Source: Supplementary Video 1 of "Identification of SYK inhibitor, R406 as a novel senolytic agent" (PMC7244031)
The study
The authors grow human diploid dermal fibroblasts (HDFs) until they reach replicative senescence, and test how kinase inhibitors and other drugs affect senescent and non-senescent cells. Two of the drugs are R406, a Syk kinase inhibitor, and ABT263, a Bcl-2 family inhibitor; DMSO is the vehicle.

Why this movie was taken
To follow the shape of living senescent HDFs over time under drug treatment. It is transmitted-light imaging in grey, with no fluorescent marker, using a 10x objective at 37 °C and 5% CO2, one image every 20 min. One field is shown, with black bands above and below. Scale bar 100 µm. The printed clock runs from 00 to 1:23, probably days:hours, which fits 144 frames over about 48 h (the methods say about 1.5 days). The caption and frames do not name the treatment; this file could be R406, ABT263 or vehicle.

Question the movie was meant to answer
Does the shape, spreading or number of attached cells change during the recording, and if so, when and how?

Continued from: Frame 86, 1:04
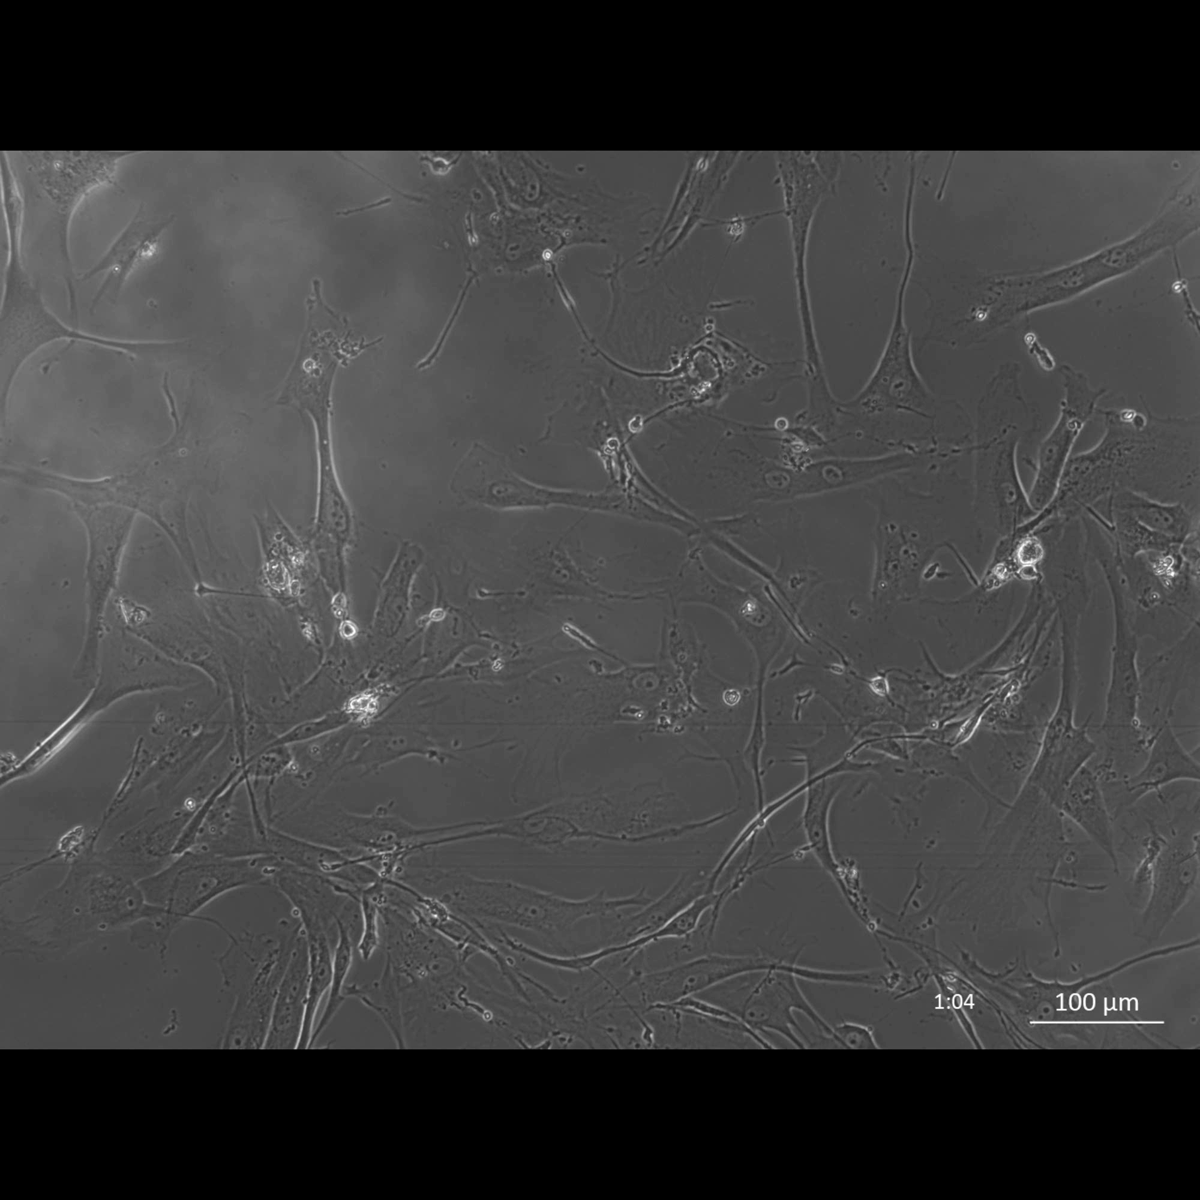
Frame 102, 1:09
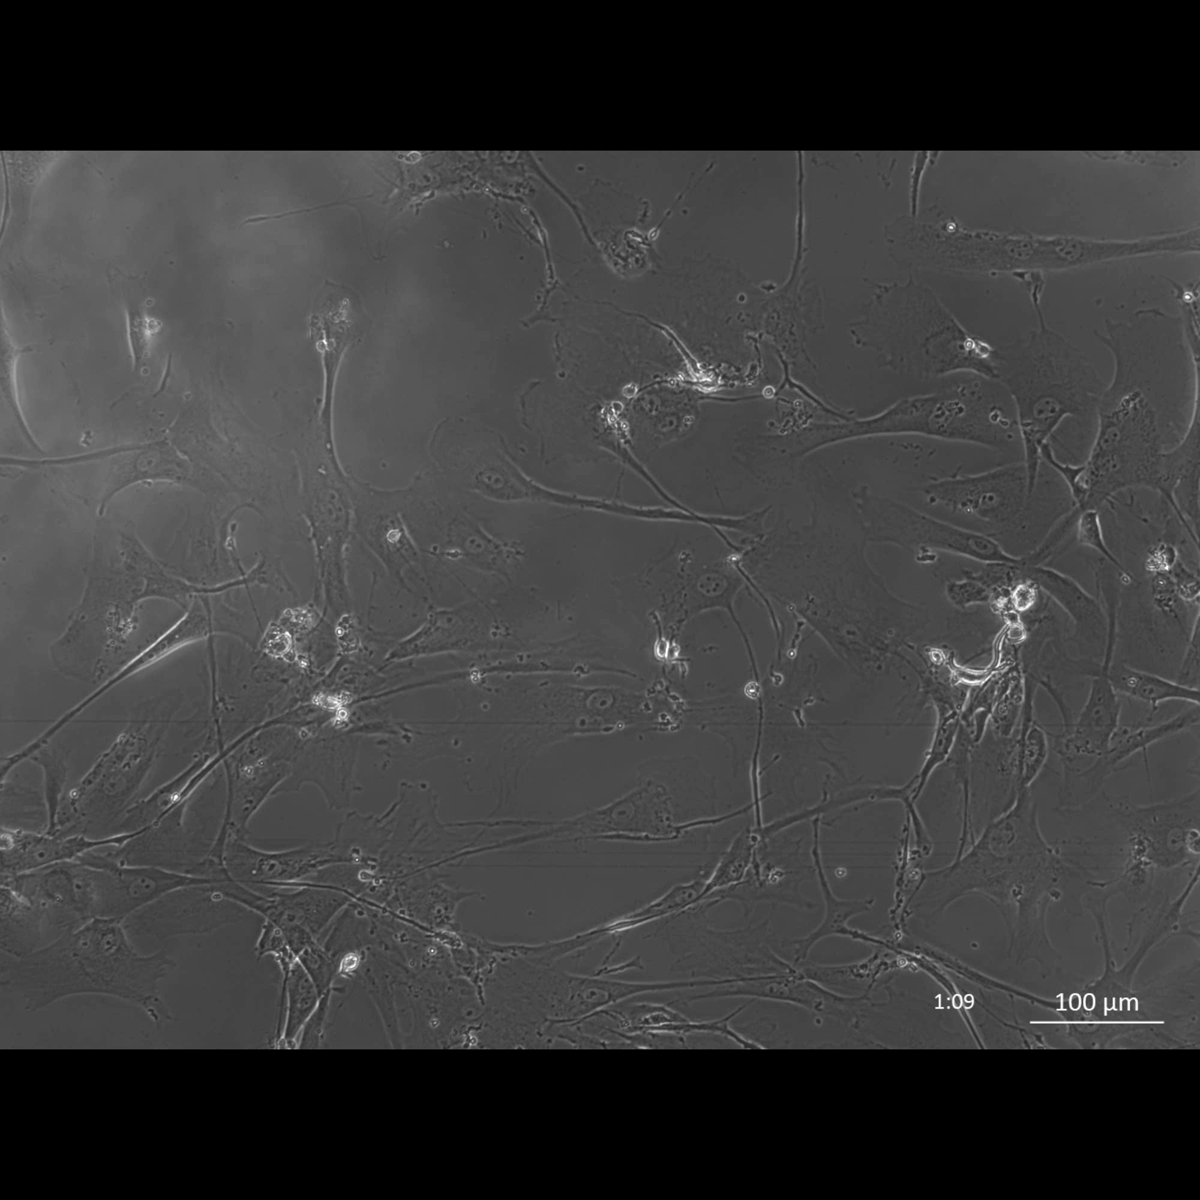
The two bodies that rounded by clock 22 have now stayed compact for about 11 h, which strengthens the case that they are dead or dying, though still held by living neighbours. The slender spindles beside the right-hand sphere gather within about an hour into one thick, refractile cord, which then bows and shortens. Its far end and the sphere draw from roughly 140 to 80 µm apart and the sphere itself shifts about 30 µm, so it is probably being dragged by its neighbours' actomyosin.

Rounding remains reversible elsewhere. The small top-left fibroblast balls up, then is thin and elongated again within about 2 h. The triangular cell at upper right loses its long upward process yet spreads sideways into a broad spindle, so its remaining adhesions hold.

In the centre, a small, flat granular cell rounds within 20 min into a bumpy, refractile ball about 20 µm across, and 20 min later it is two lobes that stay compact. No aligned chromosome plate is seen and neither lobe spreads, so apoptotic shrinkage and fragmentation fit better than division, without being proven. Most cells stay attached, without synchronous loss.

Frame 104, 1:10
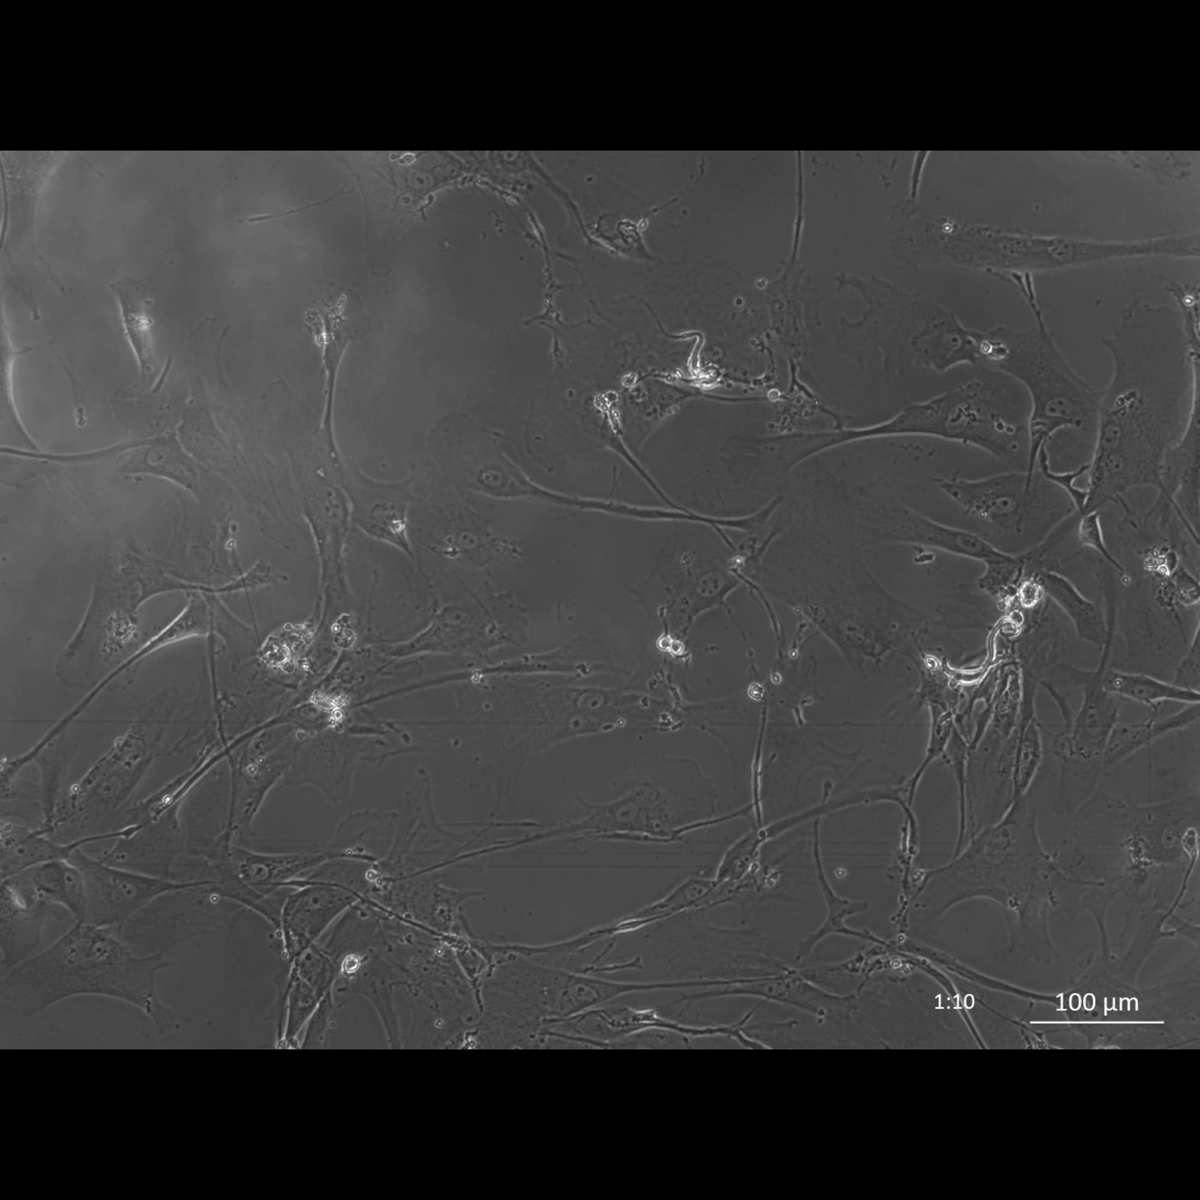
Release of tension is now as visible as contraction. Near the top centre, the thick process rising from the refractile cluster is straight at first, buckles within 20 min and is sharply kinked by 40 min. A strand under tension would stay straight, so its ends have probably come closer, or one has lost its anchor. In the centre, a fibroblast's long, curved lower process fades into a beaded thread in the last 20 min, as its body becomes more compact, consistent with withdrawal that leaves retraction fibres.

Spreading continues elsewhere. At upper right, the cell carrying bright bodies loses its pointed process, while its nucleus and broad, ruffled margin become clear. A small fibroblast in the left-central group also opens into a star shape around its bright body.

The right-hand cord has stopped shortening, and the granular lobe beside its sphere is drawn inward. The rounded bodies remain unrecovered but held in place; I see no coordinated detachment.

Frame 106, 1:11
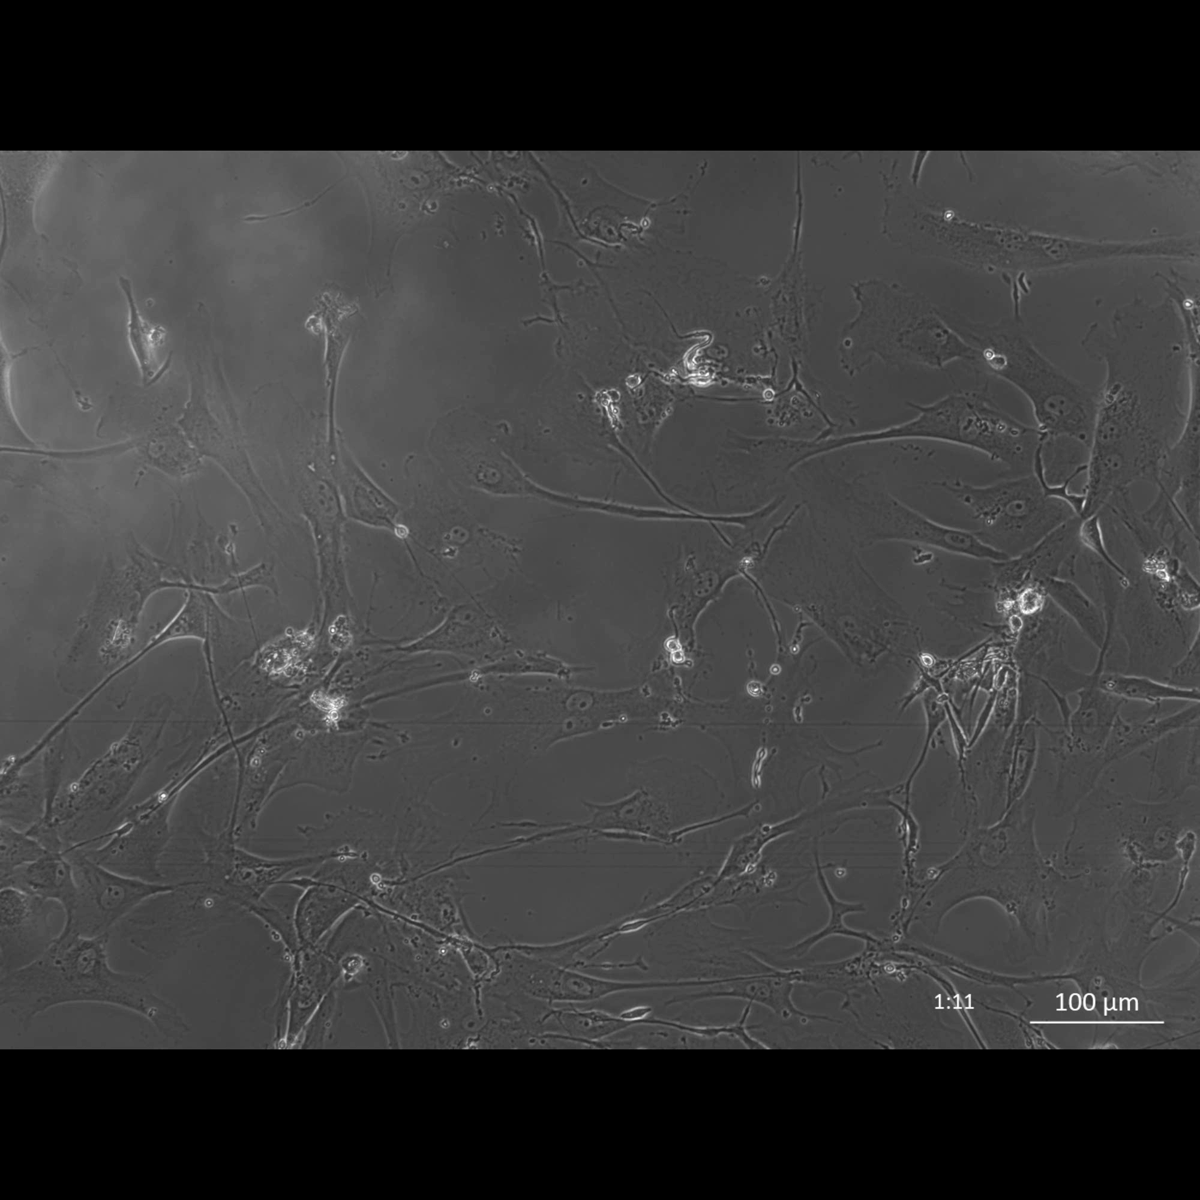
The thick cord beside the right-hand sphere gives way within the first 20 min. Its bright, bowed middle disappears, leaving a flatter granular sheet and narrow strands converging to points below. Its cells may have re-spread onto the dish, or part of the cord may have broken off. Both bright ends stay almost in place, so by now the cord was probably carrying little tension and no longer dragging the sphere.

Thin connections fail too. At upper right, a broad fibroblast loses the process joining it to the long spindle above, which keeps only a short stub, while the cell stays spread around a clear nucleus. In the centre, the beaded thread shortens to an isolated rod about 30 µm long, probably a membrane-bound fragment left by withdrawal.

The star-shaped cell in the left-central group lengthens, with its bright body now at its lower tip. The two long-rounded bodies remain compact and held, without coordinated detachment.

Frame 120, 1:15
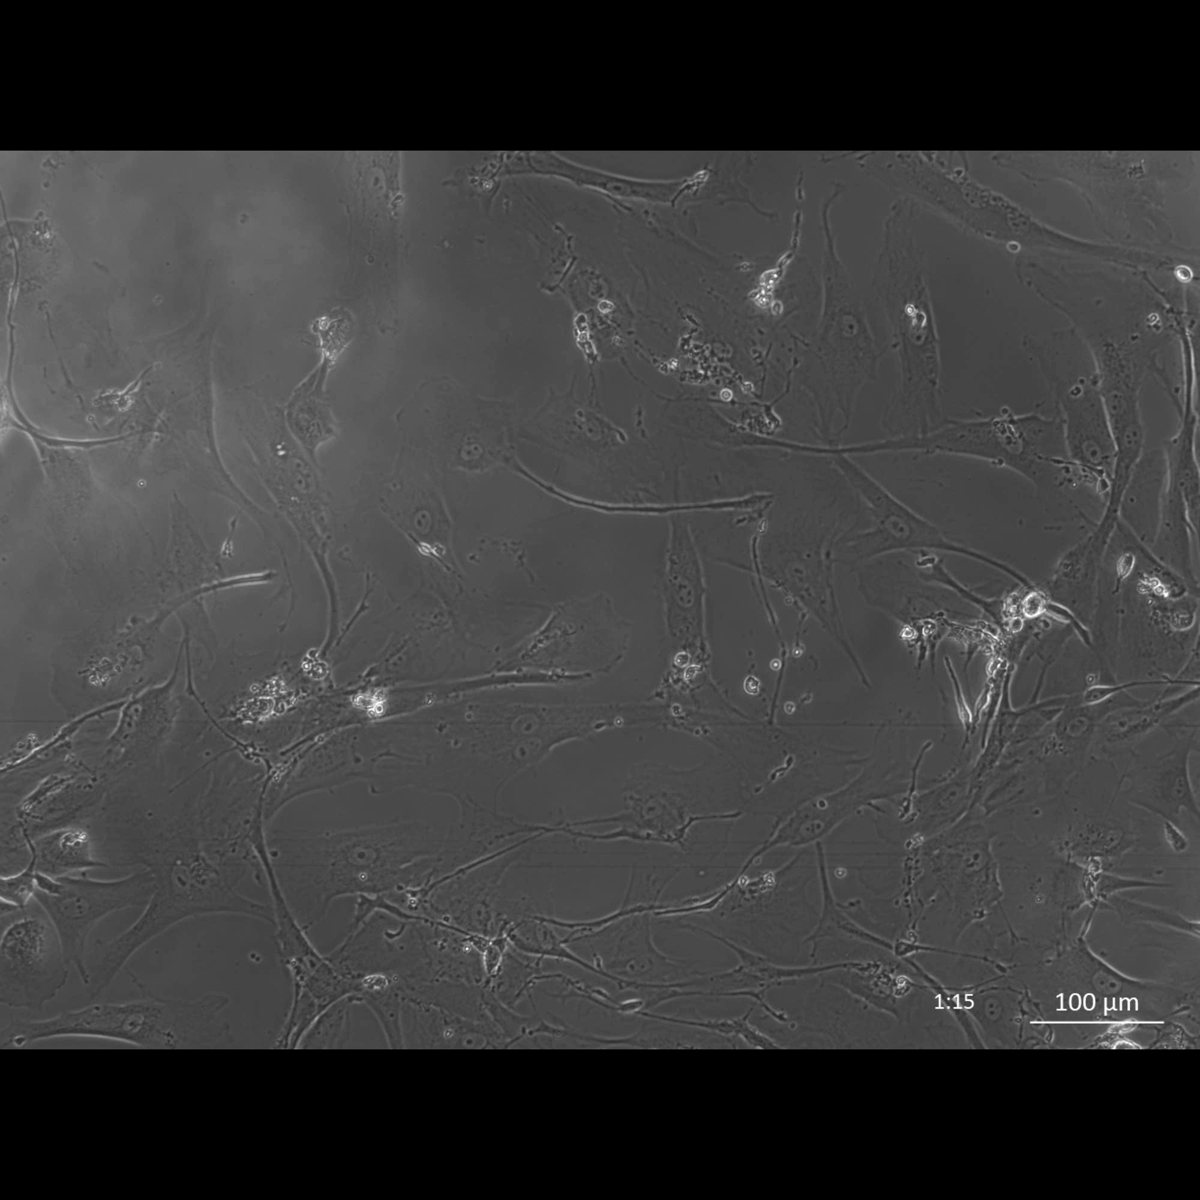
The fibroblast carrying bright bodies at upper right breaks its links with the right-hand column, then recovers. Over about 2 h it narrows and its trailing end comes free, and after a little over 3 h its nucleus has advanced roughly 100 µm with the bright bodies. It then flattens into an upright spindle beside a spread neighbour. Probably actomyosin pulled in a failed rear, and new adhesions then took the load.

The flat cell with the long vertical process at top centre collapses within about 40 min into a lobed, refractile cluster full of bright beads, and its process breaks into a beaded line. It has not re-spread about 100 min later. Recoil is possible, but fragmentation of both body and process favours early apoptosis. The kinked process beside it stays bright until about 40 min before the end of the interval, then gives way within 20 min to loose granular bodies, so it probably collapsed, fragmented or partly detached. It was perhaps dying material rather than a slack living process.

The two long-rounded bodies remain unrecovered, the left-central one displaced by neighbours. Most cells stay attached, so loss remains local.

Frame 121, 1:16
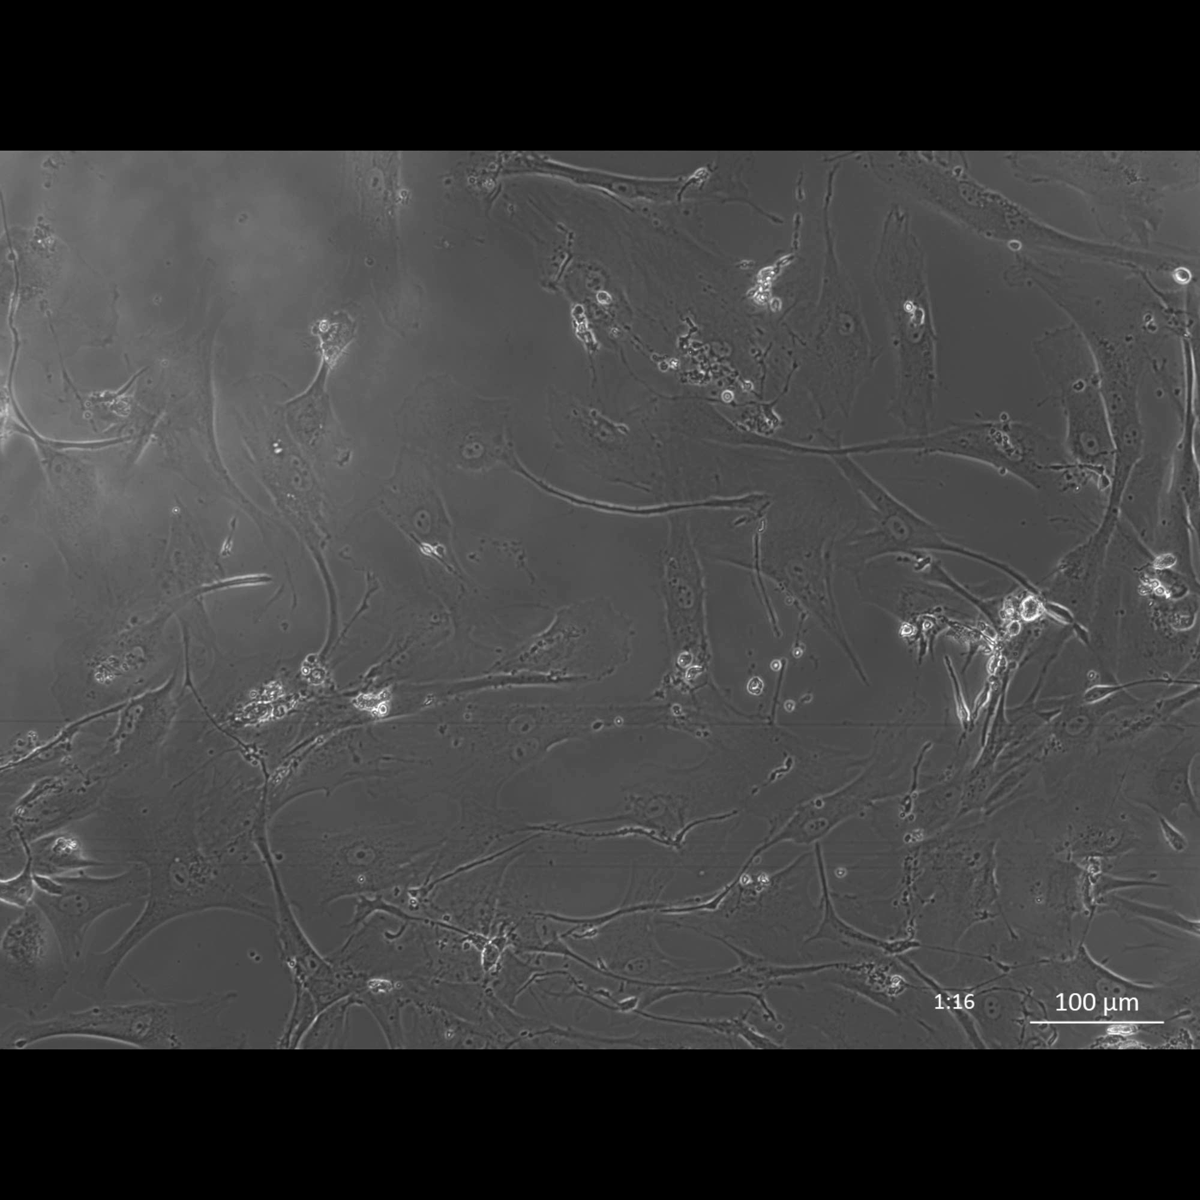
The fibroblasts shift adhesion locally over these 20 min, without a new collapse. In the upper-right column, the cell with a clear nucleus holds the broad, jagged lamella it has already put out upward, so its contacts there carry load, but the front gains little ground. Its neighbour, the long horizontal fibroblast, draws its end back from that cell and keeps a concave lower margin, as expected if actomyosin pulls in a released edge.

The curved, beaded strand in the centre now has a gap midway, and its upper part is a straight, isolated rod. It probably broke or lost an attachment, so it looks more like a remnant than a living process. Beside the right-hand column, a small refractile body shifts about 30 µm to the bright cargo, probably carried by a shortening strand.

The contracted cluster at top centre has not re-spread, and its thread looks more broken, which slightly favours dying over recoil. The two long-rounded bodies stay held in place, without coordinated detachment.

